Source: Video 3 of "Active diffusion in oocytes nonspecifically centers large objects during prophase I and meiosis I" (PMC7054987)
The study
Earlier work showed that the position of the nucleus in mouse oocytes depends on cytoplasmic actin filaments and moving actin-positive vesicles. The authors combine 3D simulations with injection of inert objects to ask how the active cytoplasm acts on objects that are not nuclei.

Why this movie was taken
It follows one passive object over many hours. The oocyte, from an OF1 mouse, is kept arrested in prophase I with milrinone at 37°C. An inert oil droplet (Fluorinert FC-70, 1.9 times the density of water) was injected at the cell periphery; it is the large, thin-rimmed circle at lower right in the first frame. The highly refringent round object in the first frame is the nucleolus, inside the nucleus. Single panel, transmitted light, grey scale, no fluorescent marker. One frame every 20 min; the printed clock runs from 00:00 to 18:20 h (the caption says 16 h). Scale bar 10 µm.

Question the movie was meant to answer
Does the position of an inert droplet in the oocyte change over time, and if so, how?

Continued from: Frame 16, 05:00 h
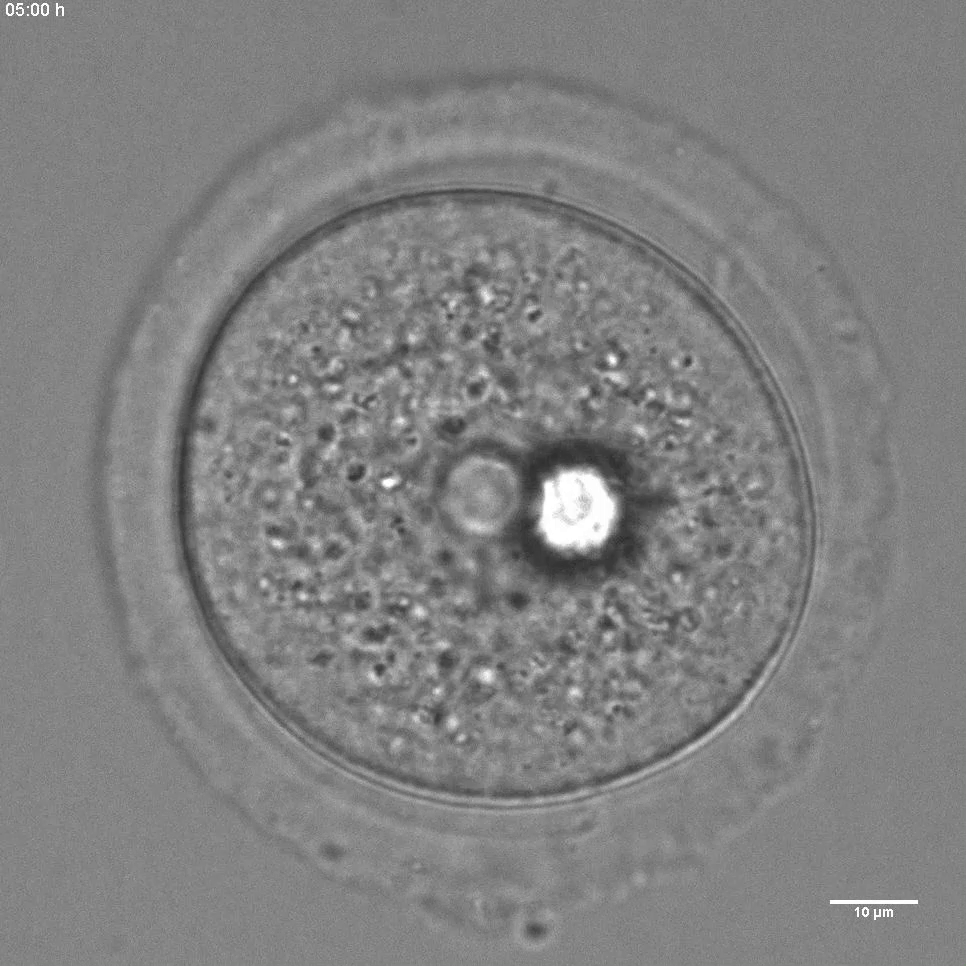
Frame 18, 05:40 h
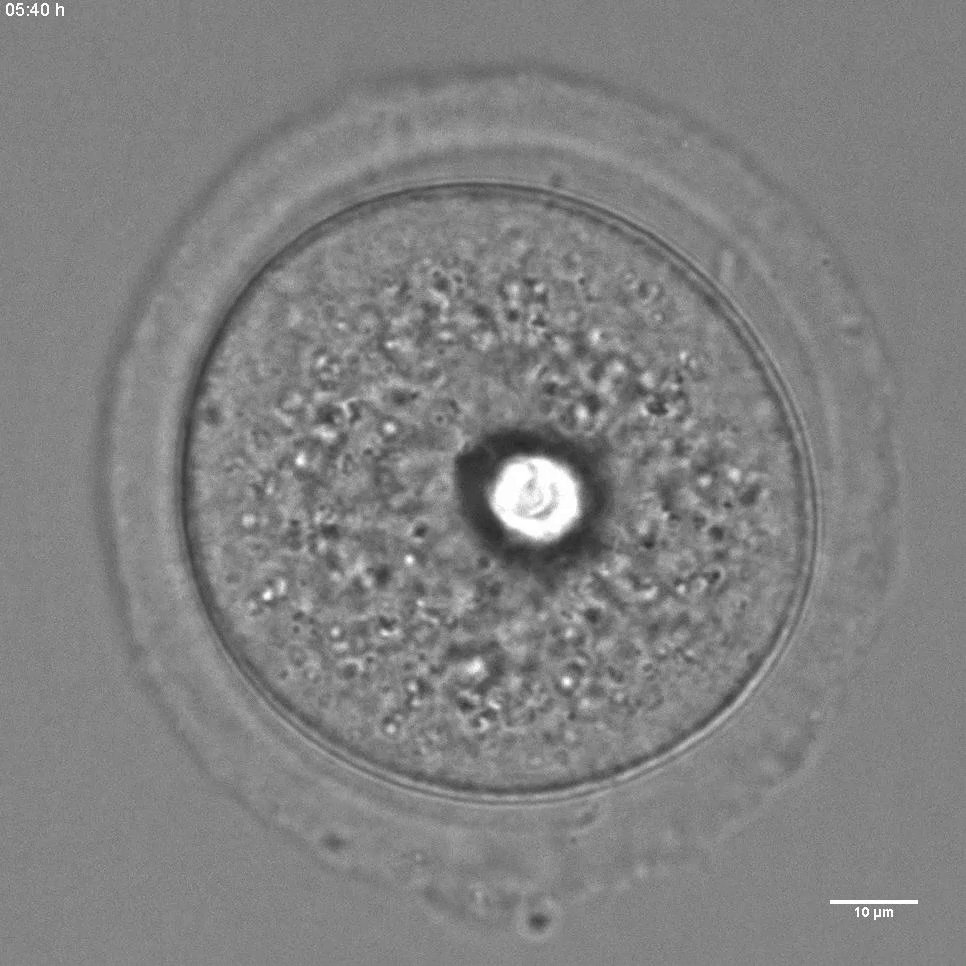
The droplet first slides about 1.5 µm around the cell with no inward gain, then moves about 5 µm in the next 20 min, bringing its centre from about 10 to 5 µm from the cell centre, its closest yet. The cell outline stays in place, so this jump is the droplet's own. The retreat at 05:00 h was therefore temporary. Long pauses and reversals broken by a large inward step fit fluctuating cytoplasmic pushes with a weak central bias, although release from a position against the nucleus could give the same jump. Its depth is still unknown.

The nucleolus was about 2 µm from the cell centre at 05:20 h, but can no longer be traced. If it stayed there, the droplet's bright core and dark halo would largely hide it, so masking is the likeliest reason. This strengthens the view that the droplet lies over or under the nucleus. Nuclear breakdown would also remove the nucleolus, but milrinone makes that unlikely, and smooth, granule-poor areas remain nearby. Prophase arrest probably holds; seeing the nucleolus again would confirm it.

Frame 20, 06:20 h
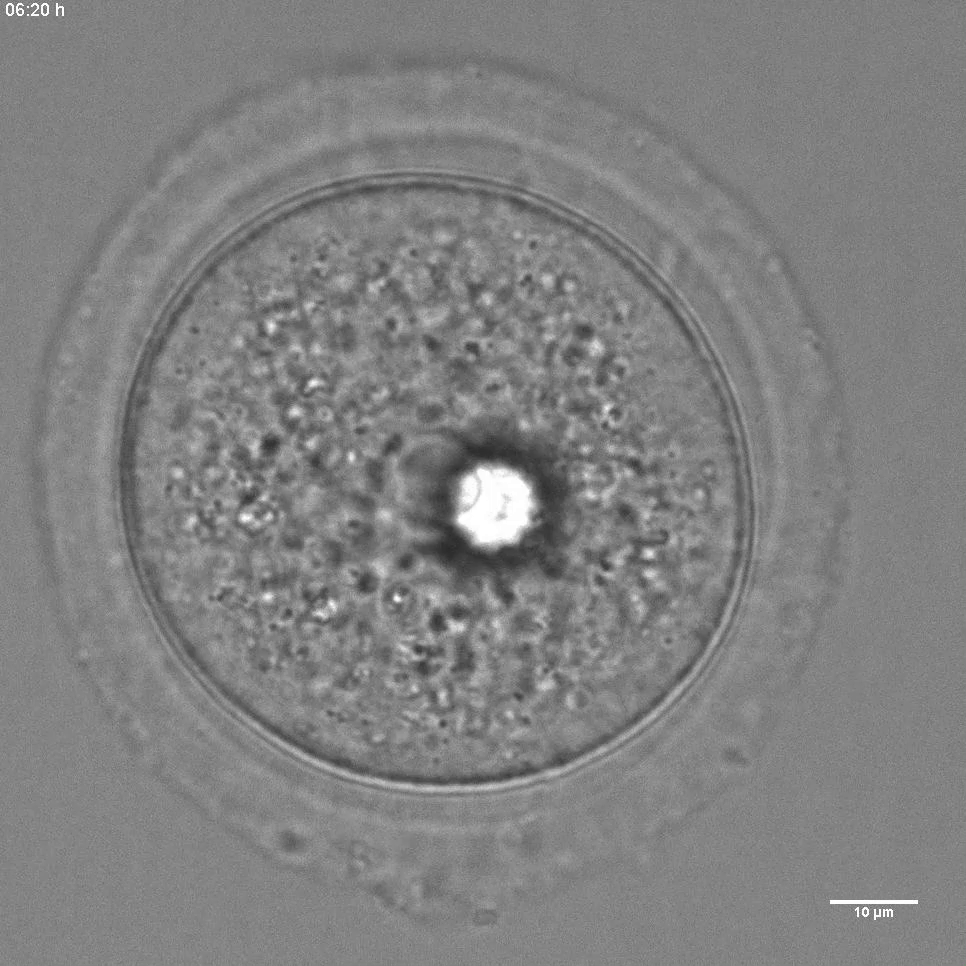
The droplet drifts back outward while the nucleolus keeps the middle of the cell. Measured against the cell outline, the droplet's centre goes from about 5 to 6.5 to 7 µm from the cell centre, so the 05:40 h approach was not a settled position. Fluctuating cytoplasmic pushes could cause this, but the nucleus may also be excluding the droplet from the centre. Gravity alone would not readily drive it outward. In the second interval the whole oocyte and zona move about 6 µm and carry the droplet along, so that last small change relative to the outline is uncertain.

A rounded outline about 9–10 µm wide, probably the nucleolus, begins to emerge beside the droplet at 06:00 h. By 06:20 h it is clearer, within about 1 µm of the cell centre, and an arc that is probably its far edge crosses the droplet's bright core. This supports the masking explanation and makes nuclear breakdown unlikely: prophase arrest appears to hold.

The two centres are only about 7 µm apart, and their outlines overlap, so the droplet most likely lies over or under the nucleus, perhaps denting its envelope. It cannot be said to be centred in 3D.

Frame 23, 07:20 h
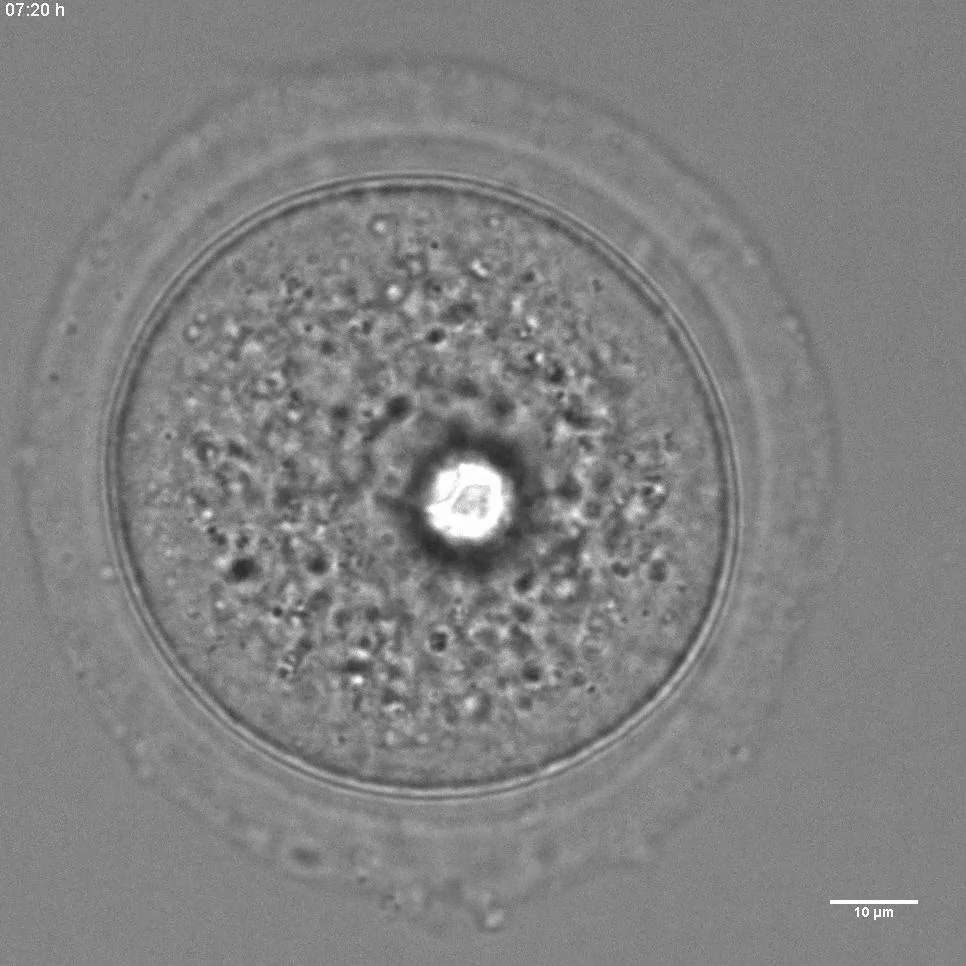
The droplet is still hovering around the nuclear region instead of settling at the cell centre. Measured against the cell outline, its centre moves out from about 7 to 9 µm, pauses there, then returns to about 5.5 µm in one 20 min step of roughly 3.5 µm. Net gain is under 2 µm over the hour, comparable to its fluctuations. Steady inward travel has probably given way to wandering driven by active cytoplasm, perhaps limited by the nucleus, whose envelope remains untraced.

The nucleolus stays within about 2 µm of the cell centre through 07:00 h, when it is a clear, round body about 9–10 µm wide, so prophase arrest holds. Its separation from the droplet widens from about 7 to 10 µm and then shrinks again. The arc across the droplet's core fades at the widest separation and returns with the approach, supporting its reading as the nucleolar edge and the two lying at different depths. The droplet's own depth, and any sinking, remain unresolved.

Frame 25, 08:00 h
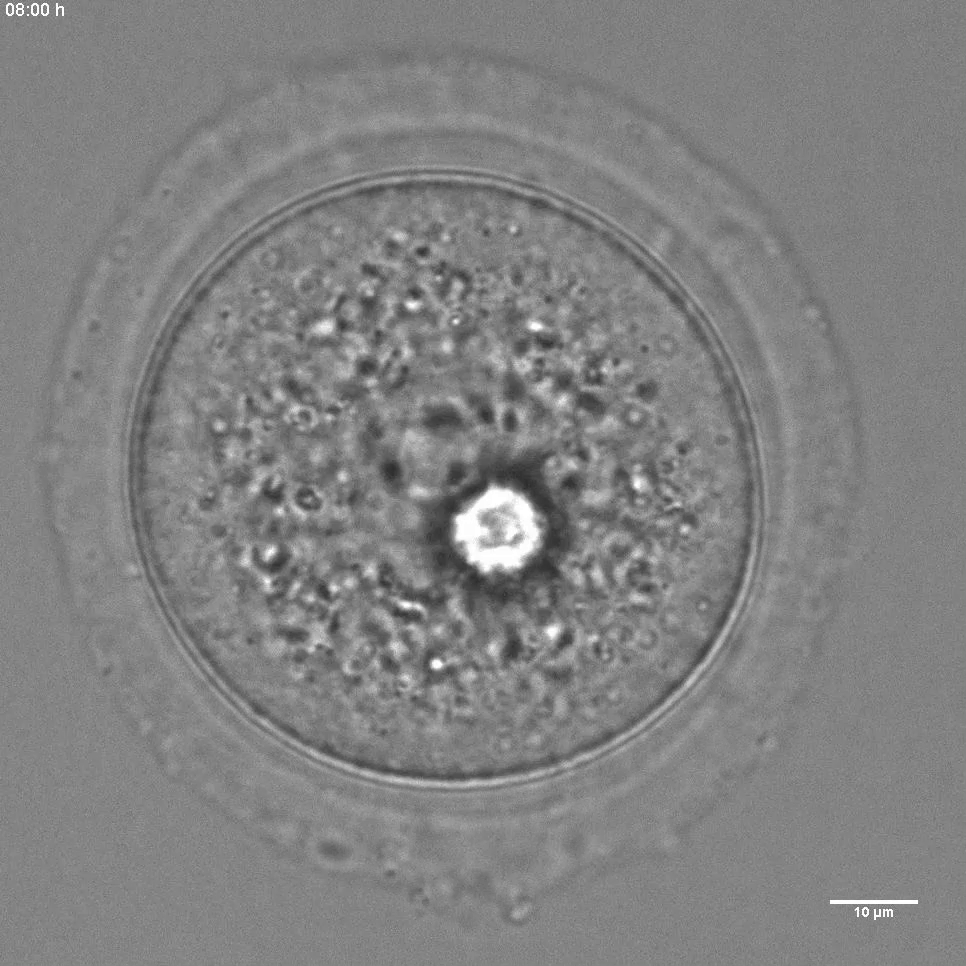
The droplet keeps wandering around the nuclear region, with large excursions that largely cancel. Measured against the cell outline, it moves about 4 µm, mostly around the centre, bringing it from about 5.5 to 4 µm away, its closest approach so far. It then runs outward about 5 µm to roughly 8 µm. Since 05:00 h it has stayed within about 4–10 µm of the centre, as expected if fluctuating cytoplasmic pushes are balanced by a weak inward bias or by the nucleus blocking the middle.

At the closest approach, a curved edge, probably the nucleolus, emerges from behind the droplet. By 08:00 h a pale, round area, probably the same body, lies about 3 µm from the cell centre, opposite the droplet and about 11 µm from it. The two may be sharing the centre, though one such arrangement could be chance. Dark bodies around it could be chromatin or overlying granules. Prophase arrest probably holds; droplet depth remains unknown.

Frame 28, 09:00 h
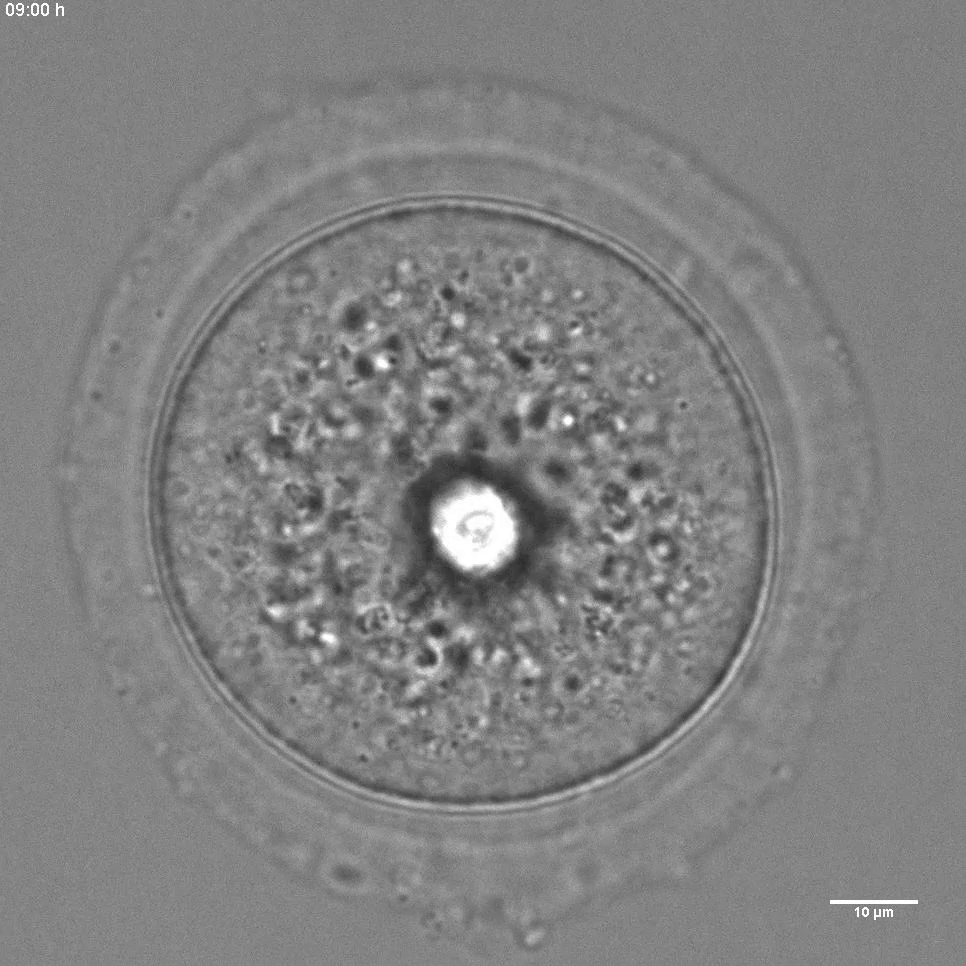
The droplet comes to lie closer to the cell centre than before, but its last and largest inward change is mostly the oocyte's movement. The centre goes from about 8 to 6.5 to 6 µm from the cell centre, then to about 3 µm in the last 20 min. The first move, about 3.5 µm, is mostly sideways and its own, and the second is barely 1 µm, as uneven pushing by a stirred cytoplasm would give. In the last interval the cell and zona together shift about 2.5 µm while the droplet moves under 1 µm in the field. The oocyte may have rolled over a low-lying droplet, so this closest approach yet need not be a push inward.

The nucleolus is unmistakable at 08:20 h, round, about 10 µm wide and some 2 µm from the cell centre, confirming the pale body at 08:00 h and intact prophase arrest then. It is half-covered at 08:40 h and untraceable at 09:00 h, most likely masked by the approaching droplet. The nucleus is therefore not strictly excluding the droplet from the centre in projection, which weakens my side-by-side sharing idea. The droplet probably lies over or under the nucleus; its depth remains unknown.

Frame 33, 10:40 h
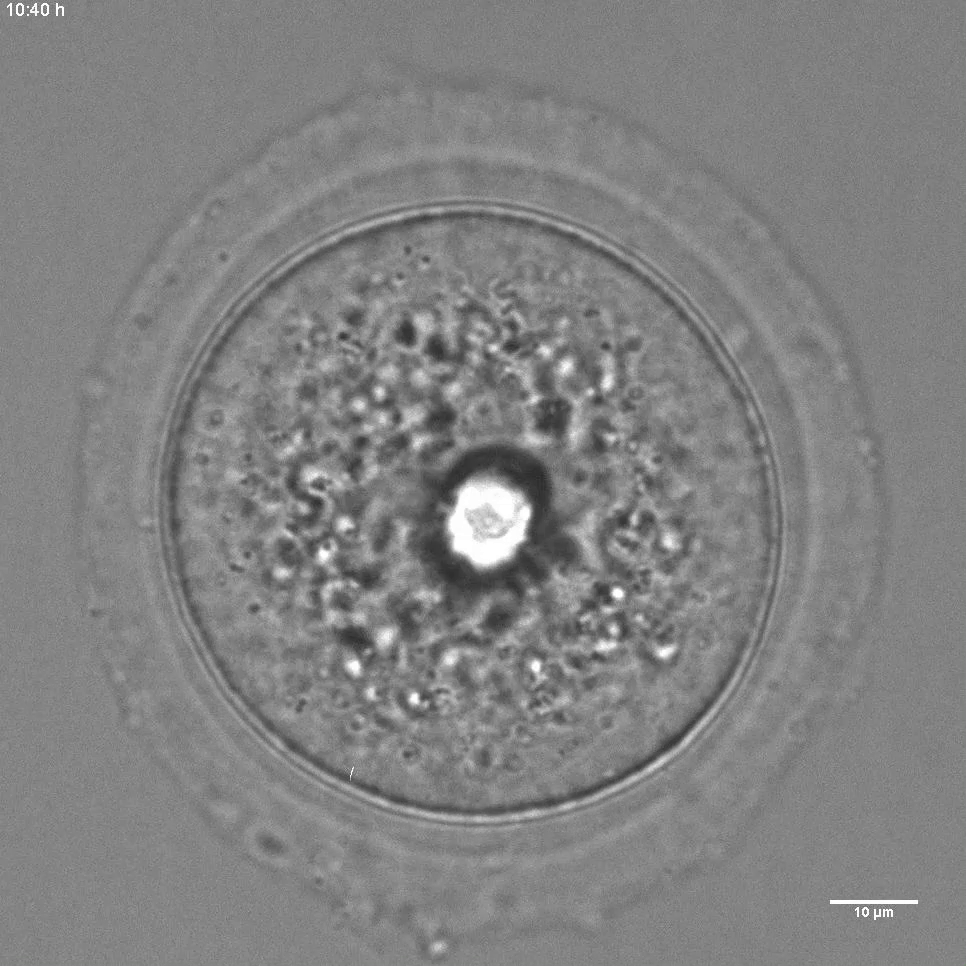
The droplet now stays near the cell centre in projection, with smaller excursions than before. Measured against the cell outline, its centre drifts out from about 3 to 5 µm from the cell centre by 09:40 h, returns to about 2 µm by 10:20 h, its closest yet, and stays within about 3 µm at 10:40 h. Each 20 min step is about 2 µm or less, compared with earlier jumps of up to 5 µm, so the 09:00 h approach has held rather than rebounded to 8–9 µm. An activity gradient weakening toward the centre would give such damped wandering, as would contact with the nucleus. A dense droplet settled at the bottom pole would also look centred, so the unresolved depth matters even more now.

A curved edge across the droplet's core at 09:40 h and a dark arc beside it at 10:00 h are probably the partly hidden nucleolus. It is not distinct by 10:40 h, presumably masked, so prophase arrest is likely but not directly confirmed. Granules are still reshuffled in every frame: the cytoplasm remains active.

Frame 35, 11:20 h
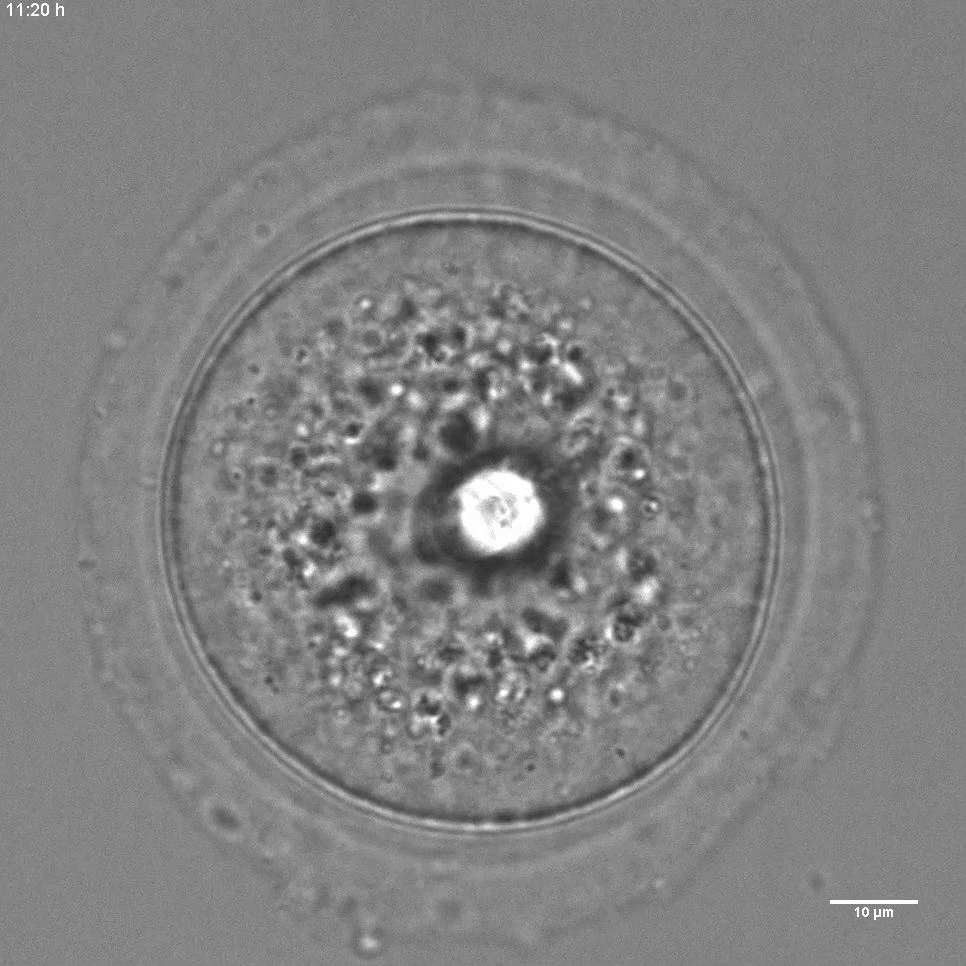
The droplet holds its place near the cell centre, jittering without escaping. Measured against the cell outline, its centre goes from about 2 to 3 to 3.5 µm from the cell centre, in steps of only about 1.5 and 1 µm. This outward drift is close to measurement error, so it is not a real departure. Weak, nearly balanced pushes from the cytoplasm would hold it this way, and lodging against the nucleus would too. A droplet resting at the bottom pole would also look central, and its strong defocus leaves that open.

At 11:20 h a curved edge appears within the dark halo on the side toward the cell centre, probably the nucleolus beginning to emerge. It lies in a smoother, granule-poor zone roughly 25 µm wide, ringed by dark granules, which may be the nuclear region. Prophase arrest is therefore likely, though the envelope is still untraced. Granules outside this zone rearrange in each frame, so the droplet's quietness does not reflect a stalled cytoplasm.

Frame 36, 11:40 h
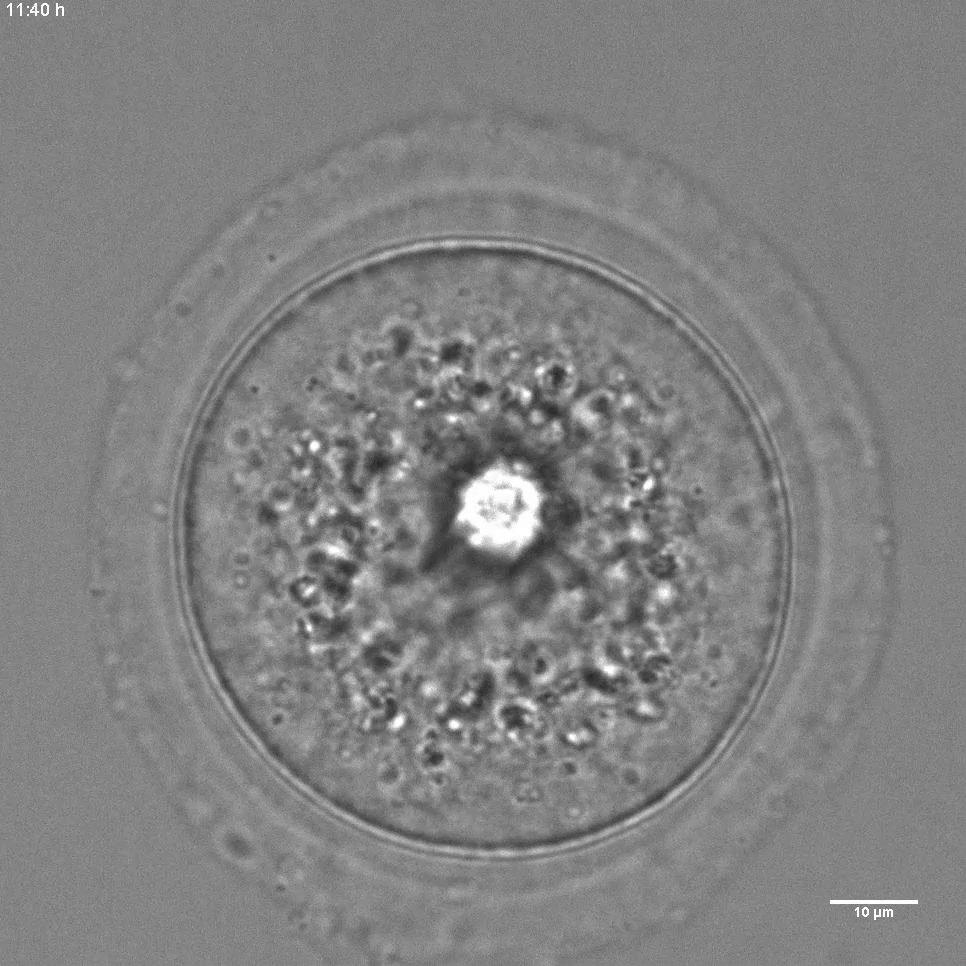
The oocyte moves more than the droplet does. The whole cell and its zona shift together by about 3 µm while the droplet moves only about 0.3 µm in the field. Measured against the cell outline, its centre therefore goes from about 3.5 to 5 µm from the cell centre, mostly around it. A push by the cytoplasm would have to cancel the oocyte's shift almost exactly, so the likelier reading is that the oocyte rolled slightly over a droplet lying low in the cell. This step is therefore not good evidence that the droplet is still being pushed, nor that it is free of the nucleus. The granules are fully rearranged again, so the cytoplasm itself is still stirred.

The droplet's edge now looks jagged and its dark surround forms a wedge, probably because granules in the light path distort its image rather than because the oil deforms. The curved edge seen at 11:20 h is gone, so the nucleolus is not confirmed here. A smoother, granule-poor central area remains, compatible with a persisting nucleus. Droplet depth is still unknown.

